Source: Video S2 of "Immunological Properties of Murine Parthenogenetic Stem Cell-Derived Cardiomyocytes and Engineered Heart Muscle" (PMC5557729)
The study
The authors examine immune properties of heart muscle cells made from mouse parthenogenetic stem cells (MHC type H2 d/d), in culture and after grafting into mice.

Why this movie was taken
Cardiac bodies (embryoid bodies treated with G418 to select for cardiomyocytes) were placed under the capsule of the right kidney of an MHC-matched B6D2F1 mouse (H2 b/d). At 28 days the kidney was harvested and, according to the methods, examined immediately under a stereomicroscope (Zeiss Lumar.V12). Single colour reflected-light view; no fluorescent marker. The implantation site is not outlined in the frames. Frame interval, real duration and scale are not stated; many of the 960 frames are duplicates.

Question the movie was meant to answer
What is the state of the implantation site 28 days after grafting, and is there any spontaneous activity in it, and if so where and with what timing?

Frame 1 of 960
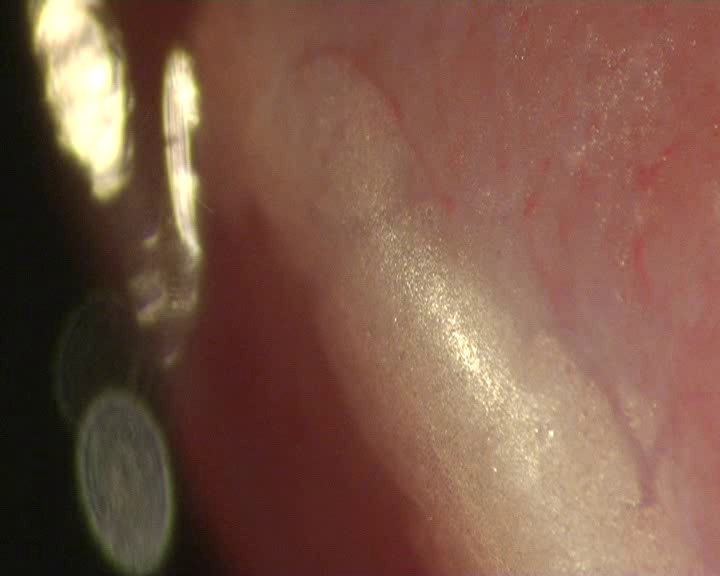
The system is a kidney that has hosted grafted heart muscle for 28 days and has just been removed from the mouse. Beneath its thin fibrous capsule lies a well-perfused cortex, a niche from which host capillaries can grow into transplanted tissue. The grafted cardiac bodies are clusters of cardiomyocytes that, in culture, can depolarise without a nerve supply: membrane currents and calcium cycling bring a cell to threshold, gap junctions pass the impulse on, and calcium released inside each cell drives the sarcomeres to shorten. Because the cells are H2 d/d and the host H2 b/d, host T cells should meet no foreign MHC, although NK cells could still respond to the missing H2 b. The movie asks whether living, excitable muscle remains.

At this moment a smooth, raised, pale ridge lies against the darker, blood-rich kidney, with fine vessels over the neighbouring surface and along its margin. It is probably the implant region under the capsule, but perirenal fat or scar could look as pale, and reflected light cannot identify cardiomyocytes. I see no obvious haemorrhage or necrosis, though this does not exclude rejection. One still frame cannot show beating; a repeated, local displacement against steady kidney would be the evidence.

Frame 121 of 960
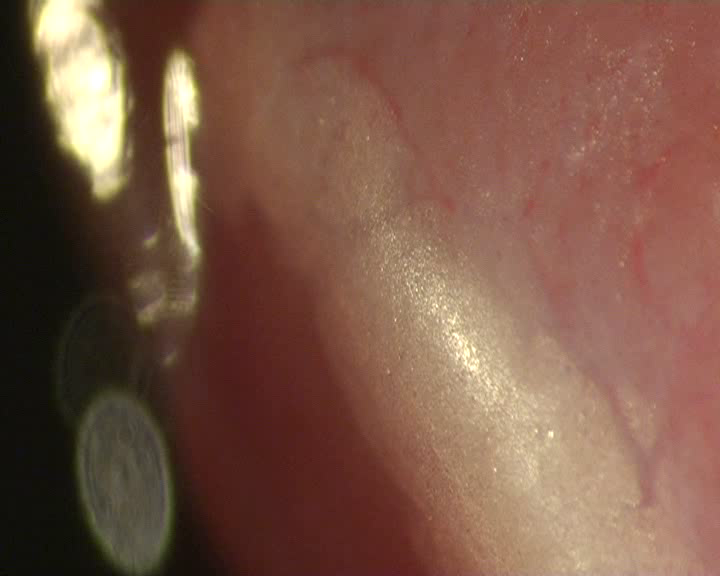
The grafted region stays at rest over this interval, with no contraction that rises and returns anywhere in it. The pale ridge, its narrower upper lobe, the branching vessel and the adjoining cortex hold their places apart from a very slow drift shared by the whole organ. The lobe's outline and mottling soften and sharpen slightly, but the open cortex does so in step, at the short regular interval of the video's compression, so this is not evidence of cardiomyocytes pulling there.

Quiet at these moments does not mean the graft is dead. Spontaneously active heart muscle spends part of each cycle relaxed, while calcium is pumped back into the sarcoplasmic reticulum and the membrane drifts toward threshold. Cooling and loss of blood flow after harvest would probably slow that drift and lengthen the pauses. A brief shift of one part of the implant against still cortex, followed by recovery, remains the sign to look for anywhere along the ridge.

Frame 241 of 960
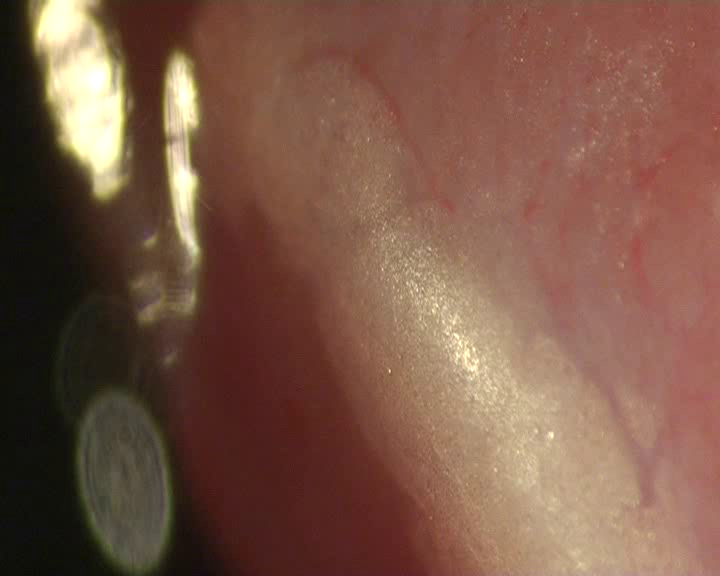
The grafted region contracts once, briefly and locally: a small twitch peaks near frame 129 and is over by about 137. The upper shoulder of the broad ridge moves first, its highlights shifting and brightening by about three per cent. The pale shelf in the notch between ridge and lobe, with the lower stretch of the marginal vessel, brightens about two frames later. This patch is drawn toward the ridge by only about 0.3 per cent of the ridge's width, then recovers. The open cortex and the branching vessel show no such brightening.

A few cardiomyocytes shortening under the capsule would tilt and pale the surface in this way, and calcium reuptake with elastic recoil would restore it. The source therefore probably lies at the shoulder and notch, not in the lobe, which hardly changes. One event does not show rhythm. The return to resting form also argues against contracture, the sustained shortening that follows when ATP runs out and myosin heads stay locked on actin.

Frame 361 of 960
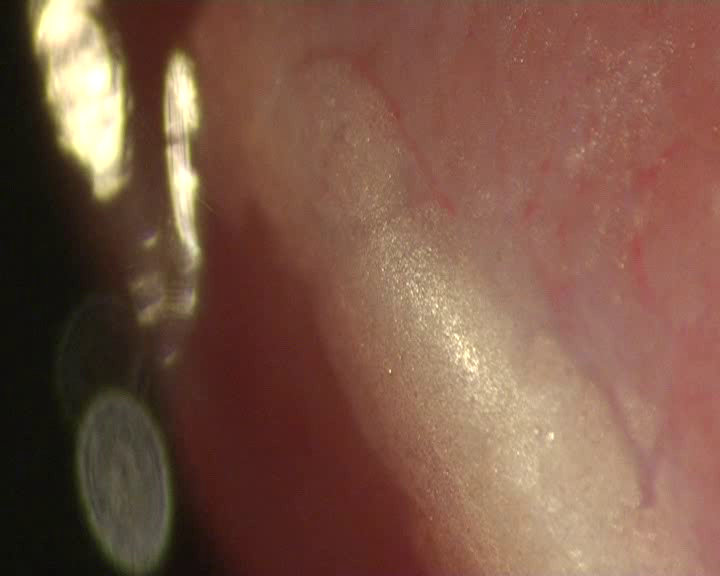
The same patch of the implant twitches again, near frame 263, about 134 frames after the first time, and now more of the ridge takes part. The upper shoulder brightens first, at about 261 to 263. The shelf in the notch follows and is drawn toward the ridge, and by 265 the ridge's opposite flank, facing the darker kidney, brightens by about 2.5 per cent. The flank fades over the next few frames and the region is near its resting form by about 273. The open cortex shows no comparable pulse.

Repetition at one site, with a quick rise and slower recovery, fits spontaneous cardiomyocyte contraction better than a shifting fluid film. The order suggests that excitation began near the shoulder and notch and then reached muscle across the ridge, which cells coupled by gap junctions would allow. The flank could instead have been pulled passively from the first site, although it did not brighten during the smaller spread of the previous twitch. Surface light alone cannot separate conduction from traction.

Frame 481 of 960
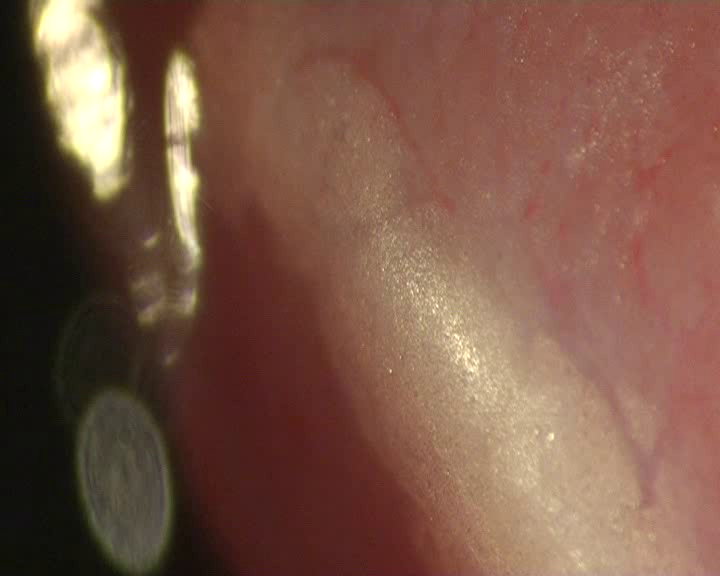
The implant gives a third brief twitch, near frame 445, about 183 frames after the second, so its beats are not evenly spaced. Once more the upper shoulder of the ridge brightens and the shelf in the notch, with the lower stretch of the marginal vessel, follows and is drawn slightly toward the ridge. Both settle within about ten frames. This time the flank facing the darker kidney does not brighten, so the activity stays on the cortical side as it did the first time. The lobe and the open cortex show no matching pulse.

The long quiet before it is therefore a pause between beats. In stem cell-derived heart muscle, added inward-rectifier potassium current slows spontaneous beating and can silence areas that still respond to stimulation (PMC8235371). Such current may have grown as these grafted cells matured, but ischaemia or cooling after harvest could also lengthen the pauses. The variable spread would fit weak or partly blocked coupling across the ridge.

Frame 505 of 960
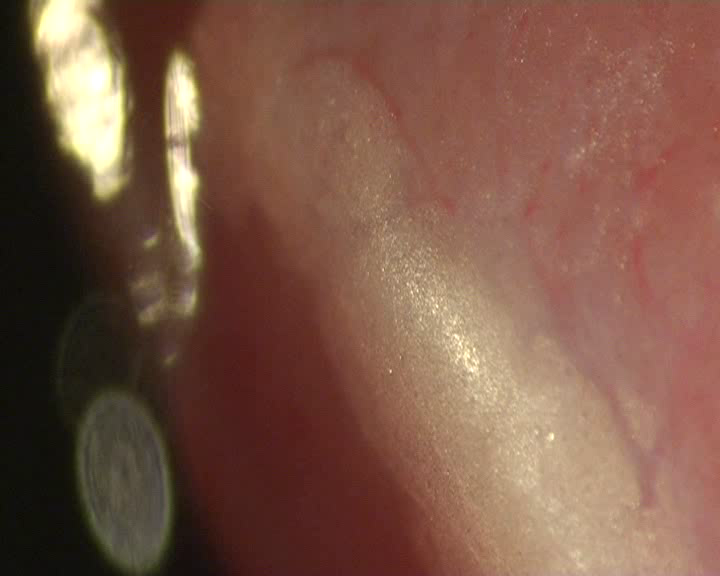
The grafted muscle rests throughout this short interval. The shoulder, the notch and the far flank of the ridge show none of the brightening or inward pull that marked the earlier twitches, and the branching vessel stays put. The lobe's mottling alters slightly, but no more than ordinary frame-to-frame variation, so it is not a contraction.

This stillness is expected between beats so widely separated. During such a pause, pacemaking cells probably drift slowly toward threshold while their neighbours stay relaxed and coupled only weakly to them. The closely spaced views make a missed twitch here unlikely, because each earlier one lasted several frames.

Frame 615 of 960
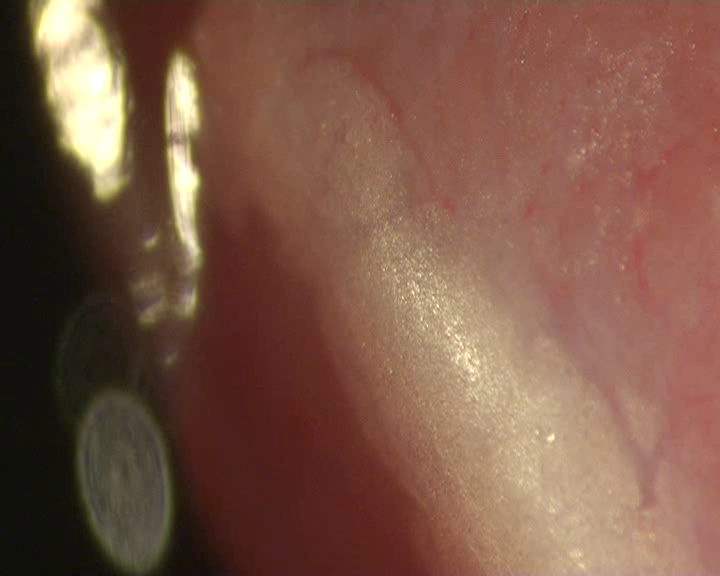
The implant twitches a fourth time, near frame 546, only about 100 frames after the third, and again the movement crosses the ridge. The upper shoulder begins to brighten at about 545. The shelf in the notch and the lower marginal vessel peak at 547 to 549, and the flank facing the darker kidney brightens at the same time by about 2.5 per cent. All have nearly settled by about 555. The open cortex and the lobe show no pulse of this kind, so a shared fluid film is a poor explanation.

The second twitch spread in the same way, whereas the first and third stayed on the cortical side. Alternation between confined and wider movement would fit muscle in which an impulse sometimes passes a poorly coupled strip and sometimes fails there, though a stronger pull from a single cluster could look alike. The kidney is out of the body, so the host's heartbeat and breathing cannot be the cause. Renal pelvic smooth muscle has its own pacemakers in mice (PMC9614935), but waves from the pelvis would not be expected to remain at one patch of the implant. Grafted cardiomyocytes are the likeliest source.

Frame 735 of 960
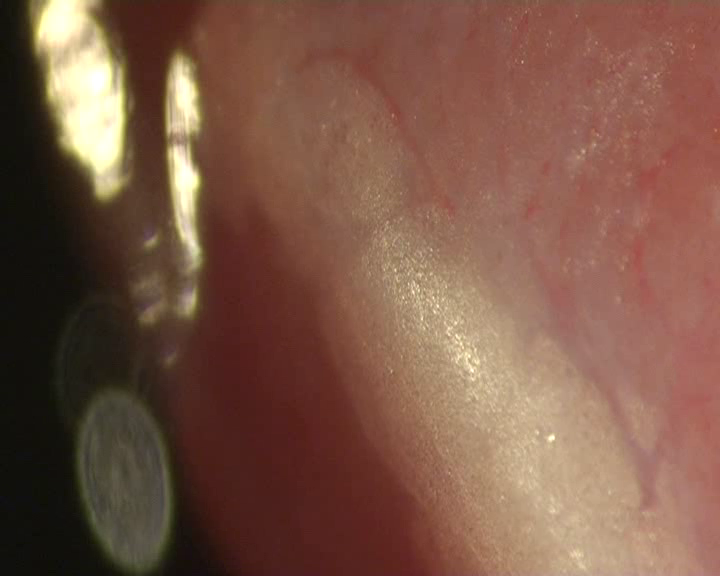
The grafted muscle stays relaxed through the whole of this interval, a longer quiet than the 100 frames that separated the last two twitches. The shoulder, notch and far flank of the ridge show no pulse, and the branching vessel and the neighbouring cortex hold their places. The lobe's margin and the marginal vessel look slightly crisper at some moments and fainter at others, within their ordinary variation and without the rise and recovery of a beat.

The active site has therefore not settled into a steady rhythm. A weak pacemaker that reaches threshold only now and then, or one whose impulse often fails to excite enough neighbours to move the capsule, would give such gaps. Energy may also be failing in tissue that has lost its circulation, but a pause on its own cannot show that.

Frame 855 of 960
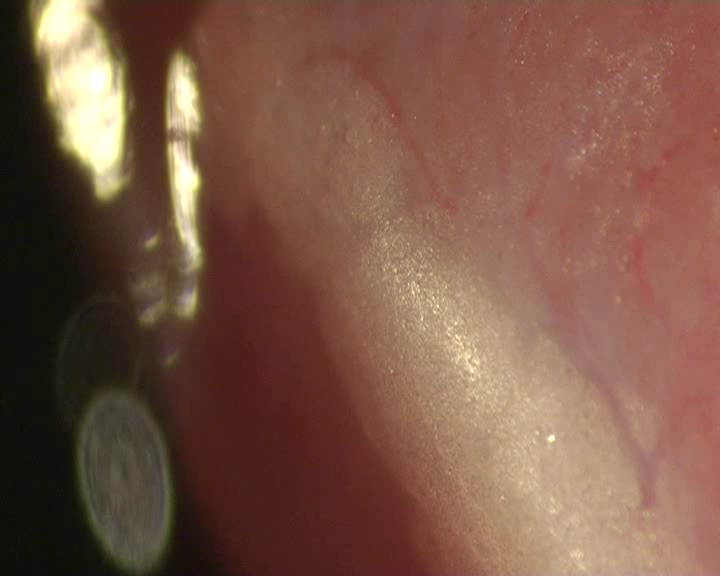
After its longest pause the implant twitches a fifth time, near frame 818, about 271 frames after the fourth. The upper shoulder of the ridge brightens by about 817. The shelf in the notch and the lower stretch of the marginal vessel peak by about 819, are drawn slightly toward the ridge, and settle by about 825. The flank facing the darker kidney does not brighten, so this beat stays on the cortical side like the first and third. The lobe keeps its form.

The twitch is about as strong as those before it, so the long gap does not reflect a steady loss of contractile force. Something upstream, pacemaking or conduction, more probably sets the timing. In mouse cardiomyocyte cultures intervals between beats also fluctuate widely and include long pauses, as the site that starts the impulse changes (PMC9541716). The beats say that some grafted muscle is alive, but not how much has been lost to rejection or scar. Staining for sarcomere proteins and infiltrating T and NK cells would show that.

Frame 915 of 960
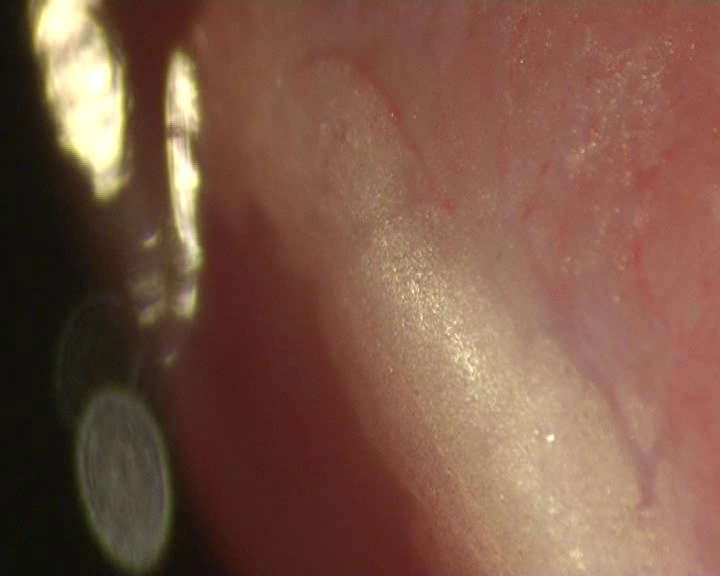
The grafted muscle gives no further local twitch that I can establish, and at the end of the interval the whole organ is displaced. From about frame 905 the lobe, the broad ridge and the open cortex move together, by about one per cent of the ridge's width. The lobe's altered outline near 915 comes with this shared shift, so it is not evidence that cardiomyocytes thickened the lobe.

The five twitches seen so far behaved differently: the shoulder and notch moved against still cortex and returned within a few frames. A displacement common to graft and kidney is better explained by handling, settling or a knock to the support than by a few cells beneath the capsule. A weak beat could be hidden inside it. The resting period since the fifth twitch otherwise continues.

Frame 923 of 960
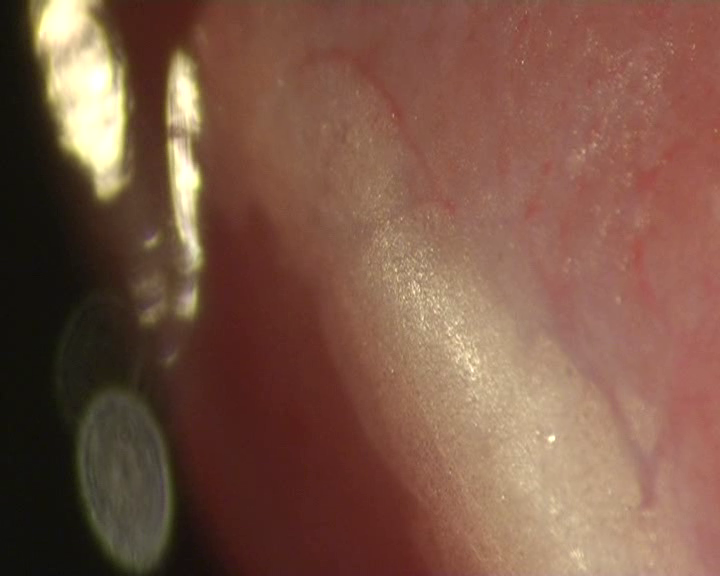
The kidney swings back toward its earlier position, carrying the implant with it. From 915 to 923 the lobe, ridge, notch and open cortex all move by similar amounts in the same direction. The lobe's changing outline over these frames is therefore not a relaxation of its own, and the marginal vessel's changing clarity cannot be read as blood squeezed out and refilled.

Relaxing cardiomyocytes would have returned one patch of the surface while the cortex stayed still, as at the shoulder and notch in the earlier twitches. No such local recovery stands out here. A faint beat could still be masked by the shared motion, and the movie does not show what moved the organ.

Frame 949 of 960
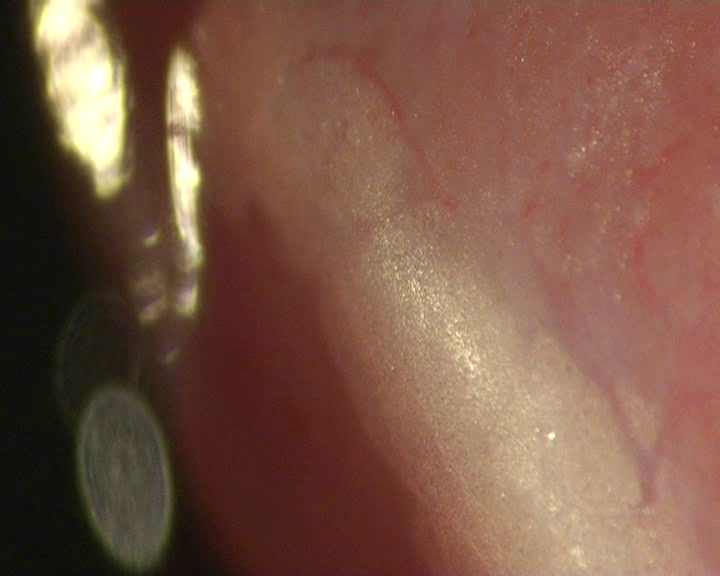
The whole organ is displaced again, from about frame 941, and the grafted region is carried with it. The lobe and the open cortex shift by nearly the same amount and the ridge by slightly less, so the lobe's rounder look at 949 reflects a new position and tilt, not shortening muscle. This shift builds over several frames, more slowly than the earlier local twitches rose.

No sixth local twitch can be separated from this motion. The similar lobe outline near 915 also came with whole-organ movement, so the spacing of the two appearances says nothing about a pacemaker. The implant's established activity remains the five brief events at the ridge's shoulder and notch, and the interval since the last one is again a pause or an end to beating.

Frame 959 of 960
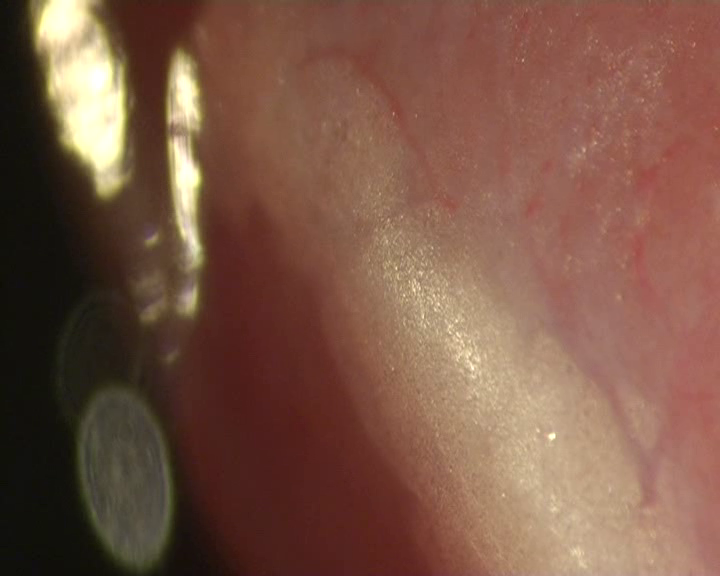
The grafted region ends at rest in its displaced position. From 951 to the end the lobe, the ridge and the open cortex remain shifted together and recover only slightly, with no local rise and return at the shoulder or notch. The lobe therefore does not complete a contraction; any flattening of its edge is small and comes with the organ's settling.

The movie closes about 140 frames after the fifth twitch. Two earlier gaps between beats were longer than that, so this final quiet does not show that the muscle has stopped. What it leaves is evidence of sparse, local, spontaneous contraction near the junction of ridge and lobe, most likely from surviving cardiomyocytes, with tissue elsewhere along the ridge that shows no beat of its own.

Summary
Grafted cardiomyocytes can beat without nerves: pacemaking currents trigger calcium release, sarcomeres shorten, and calcium reuptake relaxes them. Gap junctions spread the impulse only where the cells are coupled. Here a pale, raised ridge, probably the implant region, persists against the blood-rich cortex of the harvested kidney at day 28.

Five brief local twitches occur, near frames 129, 263, 445, 546 and 818. Each begins at the upper shoulder of the broad ridge, and the pale shelf in the notch below the lobe, with the lower marginal vessel, brightens in step or about two frames later. The shelf is drawn toward the ridge by only about 0.2 to 0.3 per cent of the ridge's width and recovers within about ten frames. At 263 and 546 the ridge's opposite flank brightens too, while at 129, 445 and 818 it does not. The open cortex shows no such pulse, so neither a shared fluid film nor compression explains them. The lobe has no beat of its own. Its apparent rounding near 915 and 949 belongs to displacements of the whole organ, which carry lobe, ridge and cortex together. No progressive contracture develops.

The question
The implantation site persists as a pale ridge without obvious haemorrhage or necrosis, visible from frame 1 to 959. It does show spontaneous activity: five small twitches at the ridge's upper shoulder and the adjoining notch, about 134, 183, 100 and 271 frames apart. The timing is irregular, and no sixth twitch can be established in the last 140 frames, although whole-organ motion after 905 could hide a weak one. Frame interval is unknown, so no rate in beats per minute can be given. Living graft cardiomyocytes are the likeliest source, because the kidney is out of the body and the movement recurs at one site. Reflected light does not identify the cells, and most of the ridge could still be muscle, fat or scar. The movie shows some contractile tissue, not how much of the graft survived or whether rejection occurred.

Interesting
First, beating is sparse and irregular. In the same study's movie of a mismatched graft at day 7, pulses with a quick rise and slower fall recur every 48 to 92 frames, also unevenly. If both movies play at the same rate, this graft beats less often. Mouse cardiomyocyte cultures show irregular intervals and long pauses too (PMC9541716). Maturation, cooling or ischaemia could each slow pacemaking. I am confident of the irregularity and unsure of its cause. Recording at a controlled temperature with perfusion, then calcium or voltage imaging, would test it.

Second, the movement crosses the ridge in only two of five beats. An impulse may sometimes fail at a poorly coupled or fibrous strip, or one cluster may simply pull harder at times. I am fairly sure of the two patterns; the conduction reading is a guess. Voltage mapping across the ridge, followed by connexin 43 and collagen staining of the same tissue, would separate them.

Third, visible vessels run mainly along the ridge's margins, and few cross its pale surface, yet the twitches arise beside a marginal vessel. Cardiomyocytes may survive best where blood supply is near, although a single active site could lie there by chance. Confidence is low. Perfused lectin, CD31 and sarcomeric actinin staining, compared between the active patch and the quiet ridge, would test it.

